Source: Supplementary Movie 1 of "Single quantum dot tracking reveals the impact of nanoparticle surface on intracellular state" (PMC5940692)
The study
The authors load fluorescent quantum dots (QDs, 605 nm emission) with five different polymer coatings into cultured cells, film them live, and track each spot's motion and brightness to assess its state inside the cell.

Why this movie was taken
It is the representative example for one coating, mPEG (thiol-terminated polyethylene glycol, one binding group per ligand), in a Chinese hamster ovary (CHO) cell. QDs were delivered by osmotic pinosome lysis: 10 min in hypertonic medium with QDs, then 3 min in hypotonic medium. Top panel: still brightfield image with nuclear stain (Hoechst, blue). Bottom panel: real-time HILO (inclined-sheet) fluorescence movie; white spots are QD signal. Single QDs blink on and off. Bromocresol green in the medium quenches QDs outside the cell. Focal plane at the cell's largest cross-section; acquired at 19.6 frames per second, within about 45 min of treatment. No clock; many file frames are duplicates. Scale bar 10 µm.

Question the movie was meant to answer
How do mPEG-coated QDs move, and how bright and how distributed are the spots, inside a CHO cell after delivery?

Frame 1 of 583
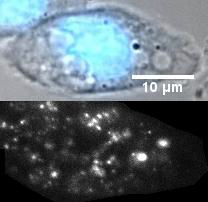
This CHO cell has been made to drink quantum dots and then burst the vesicles that held them. In hypertonic medium the cell takes up QD-laden fluid by macropinocytosis; the hypotonic step should swell and rupture those pinosomes, spilling QDs into the cytosol. Released QDs that stay single should diffuse, slowed by crowding, cytoskeleton and membranes. QDs that remain in pinosomes or enter endosomes would be confined or carried by motors along microtubules. The mPEG coating adds a further risk: each ligand holds on by a single thiol, so it may detach, exposing a surface that binds proteins or other QDs.

At this moment the QDs are very unevenly distributed. Small, dim spots, some possibly single QDs, share the cell with brighter clumps and two intense bodies in the cytoplasm beside the nucleus, near the vacuoles and granules seen in brightfield. That spread of brightness suggests many multi-QD assemblies, either aggregates or QDs packed in unruptured vesicles; bromocresol green makes signal from outside the cell unlikely. Some clusters project over the Hoechst-stained nucleus, but probably lie in cytoplasm around or above it. One still cannot separate these states; motion and blinking must.

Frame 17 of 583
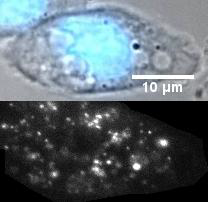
The QDs beside the nucleus are probably tumbling inside a fluid-filled compartment, while most others are held in place. The intense body there vanishes from its first position, weaker spots and haze show within the same patch, about 3 µm wide, and a bright body returns about 1.5 µm away. The patch overlies the nucleus-side vacuole in the brightfield still, so I suspect an unruptured or swollen pinosome whose watery lumen lets a QD aggregate diffuse quickly and drift through the focal plane. Blinking alone is unlikely, since many QDs rarely go dark together, but different particles may be taking turns in focus.

The clusters projecting over the nucleus and the second intense body toward the cell tip keep their arrangement and only flicker, as expected of QDs bound to structures or packed in small vesicles. Some small dim spots appear and disappear, through blinking or leaving focus. Earlier I grouped the two intense bodies together; their different mobility suggests different surroundings.

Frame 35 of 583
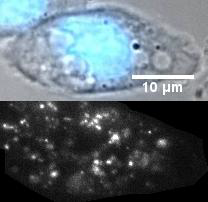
The compartment beside the nucleus keeps its QDs mobile but captive. Its large aggregate leaves focus almost at once, yet a mottled haze persists in the same patch. An elongated spot then shows and goes, and finally a smaller, dimmer one appears on the patch's nuclear side, about 1 µm from the aggregate's last position. Steps like these within about a second suit submicron particles diffusing in watery fluid; in crowded cytoplasm, aggregates that size usually move far more slowly. This strengthens the case for an intact pinosome, though I see no membrane here. The haze and the smaller spot suggest many particles share the lumen, so my single-aggregate picture was probably too simple.

Elsewhere QDs look held. The tip-ward body and the nuclear-overlying clusters stay put while their brightness shifts internally, as blinking or small jostling would cause. One small spot near the tip-ward body dims and recovers without moving, consistent with one or a few immobilised, blinking QDs.

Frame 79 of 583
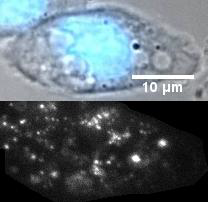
A bright QD aggregate is probably still diffusing inside the compartment beside the nucleus, dropping out of focus for no more than about 0.2 s at a time and returning without escaping. Over these 2.2 s the compartment passes from haze to a two-lobed signal, an intense compact body, a broad disc and haze again, and an intense body is back at the end. The disc looks like a defocused aggregate. The paler haze is different: it persists when no body is sharp and stays centred on the lumen, so many smaller QDs may fill the same fluid. Midway, two bodies about 2 µm apart are sharp at once, so there are at least two large emitters. The turns within one small patch fit free diffusion walled in by a membrane better than directed motor transport.

By contrast, the nuclear-overlying clusters keep their layout. The more tip-ward of them loses its intense centre and resolves into several flickering spots, as expected when immobilised QDs blink independently. The tip-ward body stays put. The diffuse disc near the cell's lower edge, about 4 µm wide, changes its texture from exposure to exposure, unlike the held bodies, so it is probably a second compartment filled with mobile QDs.

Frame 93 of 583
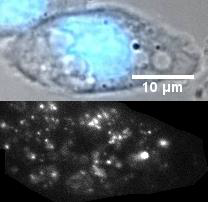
The compartment beside the nucleus holds at least two QD bodies that diffuse independently and still do not escape. The bright body fades to haze, which becomes a mottled patch and then a bright rim on the nuclear side. It next shows a compact body inside a broad disc. One particle cannot be sharp and defocused together, so this firms up my two-emitter reading. The intense body then sits about 1.5 µm tip-ward, with haze on its nuclear side, either from the other emitter or from motion during exposure. All this stays over the nucleus-side vacuole, as a watery, membrane-bound lumen would allow.

Faint haze also comes and goes over the larger neighbouring vacuole, which may hold some out-of-focus QDs too.

The other clusters and the tip-ward body remain held. A dim spot between the compartment and the nuclear-overlying clusters becomes visible and then stays put, probably by blinking on or entering focus. Nearer the tip, a small spot brightens, dims and brightens in place, consistent with one or a few immobilised QDs.

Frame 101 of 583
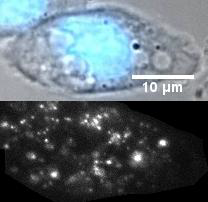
The QD aggregate beside the nucleus appears to diffuse almost as if in water, yet stays trapped in its compartment. Assuming it is the same body, in three successive exposures 51 ms apart it shifts about 0.7 µm toward the nucleus, 1.1 µm mostly toward the cell's lower edge, and 0.8 µm back toward the nucleus and the dark granule. Such turning steps are those of diffusion rather than a motor run. It then fades into mottled haze and brightens again, ending with a broad halo about 1 µm from its start. Those steps imply roughly 3–4 µm²/s. That estimate suits a particle 100–200 nm across in water, strengthening the lumen reading over cytosolic release. The halo may come from the same aggregate slightly defocused or from a second emitter.

The diffuse disc near the lower edge looks smaller and patchier and keeps changing its texture, as mobile QDs in a second compartment would. Weak haze also returns over the larger vacuole.

The tip-ward body and nuclear-overlying clusters stay put. A small spot nearby fades in place, consistent with an immobilised QD blinking off or leaving focus.

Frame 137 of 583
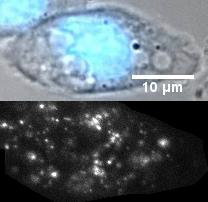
The compartment beside the nucleus still traps its QDs, and the bright aggregate spends part of each second out of the focal plane. The aggregate stays sharp for five exposures, shifting up to 1 µm between them on the nuclear side, then leaves a defocused haze for about 0.8 s, in which only small weak spots show near the patch's edge. It then returns intense beside the dark granule, crosses to the nuclear side and goes back within about 0.4 s, dimming and brightening on the way as a particle changing depth would. By the end only elongated haze remains, brighter tip-ward. The weak spots could be smaller particles sharing the lumen, although focus and blinking also change brightness.

The larger vacuole probably holds mobile QDs too: its haze returns repeatedly, and one spot briefly sharpens near its far side. I see no evidence of exchange between the two.

The disc near the lower edge broadens again, so its earlier shrinkage was reversible, as particles moving through focus would produce.

The tip-ward body keeps its position but ends dimmer and haloed, perhaps a slight axial shift. The nuclear-overlying clusters only flicker, and a dim spot below one appears, persists in place and disappears, consistent with an immobilised, blinking QD.

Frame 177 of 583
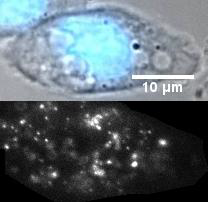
The compartment beside the nucleus almost certainly holds at least two QD aggregates, and both now lie in the focal plane together. For most of the interval it showed only mottled haze, as expected with its contents above or below focus. An intense body then comes back and ranges over the tip-ward side, and in the last three exposures two compact bodies are sharp at once along the nuclear side, closing from about 2 to 1.3 µm apart. Each exposure is separate and both bodies appear in all three, so one fast body seen twice cannot explain them. This is the clearest support yet for the two-emitter reading. Having both at one edge may be chance, or the aggregates may be brushing the membrane. Neither has escaped.

The tip-ward body sharpens and brightens again in place, so its earlier dimming was temporary. The small spot between the compartment and the nuclear-overlying clusters also returns where it was seen before, consistent with an immobilised QD blinking or crossing focus.

On the far side of the nucleus, one bright body fades to haze in place, probably a shift in depth, since a many-QD aggregate rarely blinks off at once.

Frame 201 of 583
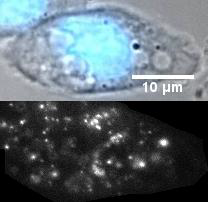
The compartment beside the nucleus keeps its QD aggregates diffusing across nearly the whole lumen without releasing them. The pair of bodies gives way to a broad haze, then one compact body returns on the nuclear side, joined by a patch of haze with a dimmer spot in it. The intense body next appears about 1.2 µm tip-ward inside a halo, the patch goes hazy again, and a bright body ends about 2.3 µm from the nuclear-side position, with a small spot at the opposite edge. If one aggregate made that journey, it nearly spans the vacuole, as a largely unobstructed lumen would allow. Haze also strengthens on the near side of the larger vacuole; transfer between them is not shown.

On the far side of the nucleus, the faded body brightens again and stays, supporting a reversible depth shift. The tip-ward body dims and recovers in place. A weak arc joins two nuclear-overlying clusters; it was there at the start, grew fainter for a while and is bright again, so it is probably a lasting structure, such as QDs held along a curved membrane or in a row of small vesicles.

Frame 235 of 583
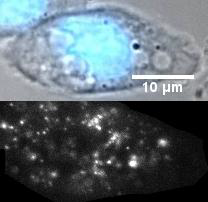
The QD aggregates beside the nucleus are still trapped and still diffusing, and one is in focus in about three exposures out of four. An intense body on the nuclear side dims, the compartment fills with a mottled disc, and this becomes a faint ring with a small sharp spot at its tip-ward edge. The ring is more likely a defocused aggregate than QDs lining the membrane, and the sharp spot would be a separate emitter. The body works across the lower half of the lumen and finally returns on the nuclear side with a dimmer one about 1 µm away, again consistent with at least two aggregates.

A tiny spot lights up between the compartment and the nuclear-overlying clusters and stays put; the same site has been lit several times before, so it is a fixed, blinking QD and not one that escaped.

The arc joining the nuclear-overlying clusters persists, though it looks grainier in single exposures, as blinking QDs along a fixed structure would. Near the tip-ward body, which dims and recovers in place, a short row of dim spots flickers over the granular cytoplasm, probably immobilised QDs in or on vesicles.

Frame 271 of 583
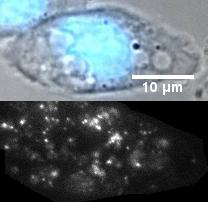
The nucleus-side compartment keeps its bright QD aggregate mobile and bounded on every side. The aggregate lingers on the nuclear side, moves through the middle to the edge facing the larger vacuole, about 2.4 µm away, and is back on the nuclear side some 0.3 s later. It then gives way to a smaller, dimmer spot and to haze, while haze also shows over the larger vacuole. At the end a compact spot lies at the lower edge beside a hazy lobe. An aggregate leaving focus in the nucleus-side lumen, plus other mobile QDs in the larger vacuole, would explain this. The bright body turns back at the edge between the two, and the vacuoles do not brighten and dim together, so the lumens are probably separate.

The tip-ward body stays bright, then abruptly dims to a halo in place, probably another axial shift. The row of dim spots nearby reappears at the same sites, strengthening the case for immobilised, blinking QDs. The nuclear-overlying clusters keep their layout, but the most tip-ward one has by now faded to under half its early signal while its neighbours have not. That local loss points to a shift out of focus or to QDs there going dark, rather than to general bleaching.

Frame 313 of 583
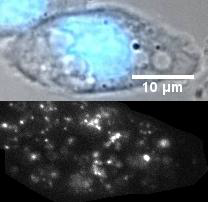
The nucleus-side compartment goes on trapping mobile QD aggregates, and its tip-ward limit holds. An intense body first appears toward the nucleus and dark granule, about 1.8 µm from the spot last seen, then only haze remains. Compact bodies next appear several times near the edge facing the larger vacuole. After a patchy interval, an intense body ends there, about 2 µm from the first position. None is seen beyond that edge in any exposure, and haze over the larger vacuole stays weak, so the two lumens are most simply read as separate. These bodies may be one aggregate or several.

The tip-ward body refocuses in place, so its dimming was reversible. On the far side of the nucleus, one body brightens, dims and brightens while another weakens; their opposite changes argue against a global focus drift and for local axial movement or blinking. The row of dim spots sharpens into three at familiar sites, as immobilised, blinking QDs would. The more tip-ward nuclear-overlying cluster shifts brightness among its spots but stays anchored.

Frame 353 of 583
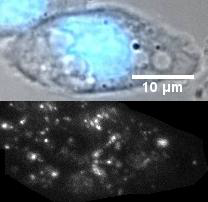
The nucleus-side compartment still traps at least two QD bodies, and one view now separates them by nearly its full width. After the aggregate at the tip-ward edge gives way to haze, an intense body lies about 2.4 µm away at the nuclear edge, with a dimmer one some 2.2 µm tip-ward of it. Both then go, leaving a disc about 3 µm wide with a faint rim, then haze with passing weak spots, as expected when aggregates diffuse above or below focus. No escape is visible.

The weak band joining the two more central nuclear-overlying clusters is at its brightest so far along the same path. QDs held along a membrane fold or in a row of small vesicles would fit.

Near the far tip, a faint spot brightens and stays put, probably immobilised QDs blinking on or entering focus. The tip-ward body broadens, then brightens into an elongated shape in place, perhaps several QDs or a slight tilt.

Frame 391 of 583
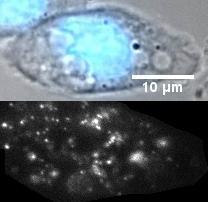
The compartment beside the nucleus keeps its large QD aggregate captive and shows more than one emitter at a time. A bright body with a halo spreads into a disc nearly 3 µm wide, then a compact body reappears with haze on its tip-ward side. Next, a small sharp spot sits at the nuclear edge while separate haze fills the middle; a similar spot then appears about 1 µm inward, before a broad, bright patch returns. In between, bright bodies show on both sides of the lumen, so these spots cannot be followed as one particle. Sharp spot and haze together again require two emitters at different depths.

The tip-ward body loses focus in place. The most tip-ward nuclear-overlying cluster briefly looks ring-like, then resolves into a row of spots, so blinking among fixed QDs is likelier than rearrangement. The band joining two clusters stays on its path with spots flickering along it, so QDs held on a lasting structure remain likely. The faint spot near the far tip also disappears.

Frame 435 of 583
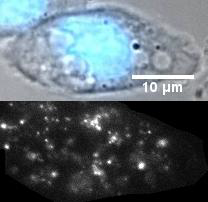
The nucleus-side compartment still holds its QD aggregates, and its lumen probably contains many smaller QDs too. The compartment first goes hazy. A compact body then sits at its lower edge beside a disc about 2.5 µm wide, and another next appears roughly 2.6 µm away, at the edge by the dark granule. After more haze, an intense body returns within about 0.2 µm of that lower-edge site. Bright bodies range over the whole lumen between these two visits, so the repeat is probably chance and not retention against the membrane. The haze stays roughly centred over the vacuole while the bright bodies move about, as a many-particle lumen would look, though a second, defocused aggregate remains possible. No escape is visible.

In the granular cytoplasm, one spot of the dim row outlasts its neighbours and brightens at a fixed site, consistent with immobilised, blinking QDs. The tip-ward body refocuses in place. The band between the nuclear-overlying clusters weakens toward the end but can still be made out, while the clusters stay anchored.

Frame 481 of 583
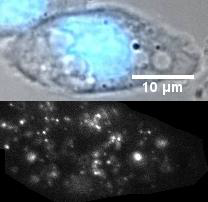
The compartment beside the nucleus still traps its QD aggregates. The body at the lower edge gives way to a mottled patch about 1 µm off-centre, toward the nucleus and the dark granule. A compact, elongated body next appears on the tip-ward side, followed by broad patches, and finally an intense haloed body about 1.4 µm back toward the nucleus. Off-centre patches like the first are probably an aggregate moving out of focus. When no body is near focus, though, a paler haze stays close to the centre of the lumen, so smaller QDs spread through the fluid remain likely as well. No escape is visible.

The band between the nuclear-overlying clusters persists, with a membrane fold or row of vesicles as the likely anchor. The row of dim spots drops out and recovers at its old sites, as immobilised, blinking QDs would. On the far side of the nucleus, one body sharpens while another blurs, again suggesting local axial shifts. The tip-ward body ends hazy in place.

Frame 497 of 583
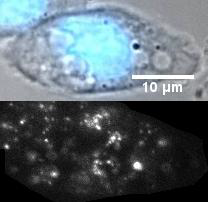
The QD aggregate beside the nucleus is still trapped, and a second particle shares its lumen. A small sharp spot at the edge toward the dark granule brightens over the next two exposures into an intense body, which then moves toward the nucleus. The spot was therefore probably the aggregate itself coming into focus. Soon afterwards an intense and a dimmer body are sharp at once about 2.3 µm apart, which does require two particles. Mottled haze with weak spots follows for about 0.3 s, and an intense body ends at the lower edge, about 1.4 µm from its start.

At the nucleus's tip-ward edge, a short elongated spot appears briefly. It lies over the fading, most tip-ward cluster, where spots have flickered throughout, so blinking of held QDs is likelier than a free QD passing through.

The nuclear-overlying clusters flicker in place, and their connecting band is somewhat weaker. Beyond the nucleus, one body blurs while another sharpens, as local axial movement would produce. The tip-ward body brightens, then ends haloed in place.

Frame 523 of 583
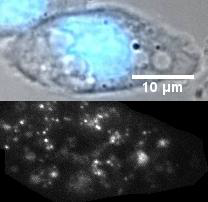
The nucleus-side compartment still traps more than one QD particle, and its contents come into focus together again. The intense body at the lower edge gives way to a weak, elongated spot with haze, then to a ring about 2.7 µm wide and a mottled disc, as expected when an aggregate diffuses above or below focus. Two compact bodies next show about 1.6 µm apart and stay sharp together into the next exposure, so they are two particles and not one fast body caught twice. Both look dimmer than the intense one; they could be smaller, or simply off focus. Haze follows, and a bright, broad body ends about 1.4 µm from the start, probably slightly defocused. No escape is visible.

A dim spot about 1 µm outside the compartment, near the dark granule, stays fixed throughout, as does the flickering row beyond it, consistent with immobilised, blinking QDs. Beyond the nucleus, one faint spot sharpens and then persists in place. The nuclear-overlying clusters stay anchored, and the tip-ward body blurs and refocuses without moving.

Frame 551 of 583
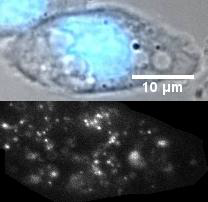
The nucleus-side compartment still traps at least two QD particles of unequal brightness. The broad body fades to weak haze, then an intense, compact body appears about 1.5 µm toward the nucleus. It gives way to a faint disc about 3 µm wide, probably an aggregate out of focus. A small spot then shows at the lower edge, leaves that site, and a dim spot is seen there again 0.2 s later when a brilliant body sharpens some 1.7 µm tip-ward. Because the site is empty in between, nothing shows the dim particle lingering at the membrane. A similar bright and dim pair, about 1.8 µm apart, shows again 0.15 s after that, so two particles are well supported. An intense, haloed body ends about 2.2 µm from the brilliant one, with haze beside it and no visible escape.

The dim row alternates between one and three visible spots at fixed sites, as immobilised, blinking QDs would. The band between the nuclear-overlying clusters persists faintly along its old path, still fitting a fold or vesicle row. The tip-ward body refocuses in place.

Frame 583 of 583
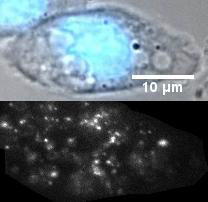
The nucleus-side compartment keeps its QD aggregates mobile and captive to the end. The intense body gives way to a broad disc and about 0.6 s of mottled haze; a compact body then returns at the nuclear edge with a separate hazy lobe tip-ward, again implying two emitters. An even brighter body next lies about 0.9 µm tip-ward, and only faint haze remains. No escape is visible. I favoured a pinosome, but a swollen endosome would behave alike.

A sharp spot at the nucleus's tip-ward edge comes and goes several times over the most tip-ward cluster, which has otherwise faded, so it is probably a held QD blinking. The other nuclear-overlying clusters and the sharply focused tip-ward body stay put, while the dim row flickers at its old sites.

Overall, mPEG-coated QDs here are unevenly bright, mostly clustered and held, with a minority diffusing inside vacuoles. Aggregation after ligand loss and incomplete pinosome release could both contribute; these views cannot separate them, and free cytosolic QDs remain unproven.

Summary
In hypertonic medium, the CHO cell takes up QD-laden fluid into pinosomes, which the hypotonic step should burst to release QDs. The clip is already post-delivery and has no clock. Every file frame is a separate exposure, so at 19.6 frames per second it lasts about 30 s.

Two QD populations persist throughout. Most QDs, including the nuclear-overlying clusters, the band joining two of them, the tip-ward body and a row of dim spots, keep their sites from frame 1 to 583 while flickering or blurring, as QDs bound to structures or packed in small vesicles would. The tip-ward body, for example, is hazy at frame 271 and sharp at 583, yet holds its position within about 0.1 µm. The most tip-ward cluster fades steadily, mostly between frames 100 and 320, while its neighbours hold their brightness over that time.

Beside the nucleus, bright QD bodies wander within a patch about 3.3 µm wide, over a vacuole seen in brightfield. They leave focus for at most about 0.7 s and return, over a pale haze that stays centred and may be many smaller QDs. Two bodies sharp at once (frames 177, 326, 515, 546) show at least two particles. The simplest explanation is diffusion in a membrane-bound lumen, probably an unruptured pinosome or swollen endosome. In no exposure did I see escape, rupture or directed transport.

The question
The movie answers much of it for this cell. mPEG-coated QDs are unevenly distributed and very unequal in brightness, from dim blinking spots to intense bodies that probably contain many QDs (frames 1, 101, 435). Most are clustered and nearly stationary: outside the nucleus-side compartment, about 98% of spot detections fall at sites lit again and again. A minority move fast within that compartment (frames 101, 271, 435), and probably within the larger vacuole and the disc near the lower edge, whose texture changes from exposure to exposure. Brief spots at the nuclear edge (frames 486, 566) lie over a flickering cluster and do not show free cytosolic QDs. The paper's pPEG movie, measured the same way, gives about six times the share of detections at rarely lit sites, and the aCOOH movie gives about twice, so mobile QDs would have been noticed here. Aggregation and vesicle trapping look alike, and very fast single QDs may blur out. One cell per coating cannot show what mPEG causes.

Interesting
1. The QD aggregates beside the nucleus typically step about 0.65 µm in 51 ms, implying roughly 3–4 µm²/s, and their mean squared displacement levels off near 1.7 µm² within half a second. That suits particles 100–200 nm across in a watery lumen with walls. I am confident about confinement, less about the rate, since particles swap identity and leave focus. Labelling the membrane and co-loading a fluid-phase dextran, with 3D tracking of beads of known size, would test this and measure lumen viscosity.

2. The tip-ward body and some bodies beyond the nucleus blur and refocus at fixed lateral sites, independently of one another (frames 313, 481). Tethered vesicles moving axially could explain this; confidence is moderate, because blinking contributes. Simultaneous two-plane imaging with endosome labels would separate these.

3. No clear directed run appears among the clusters. The vesicles may be anchored, osmotic shock may have suppressed motor transport, or the clip may be too short. The absence is fairly clear; its cause is a guess. Longer movies with labelled microtubules and endosomes, comparing unshocked cells and recovery times, would test it.

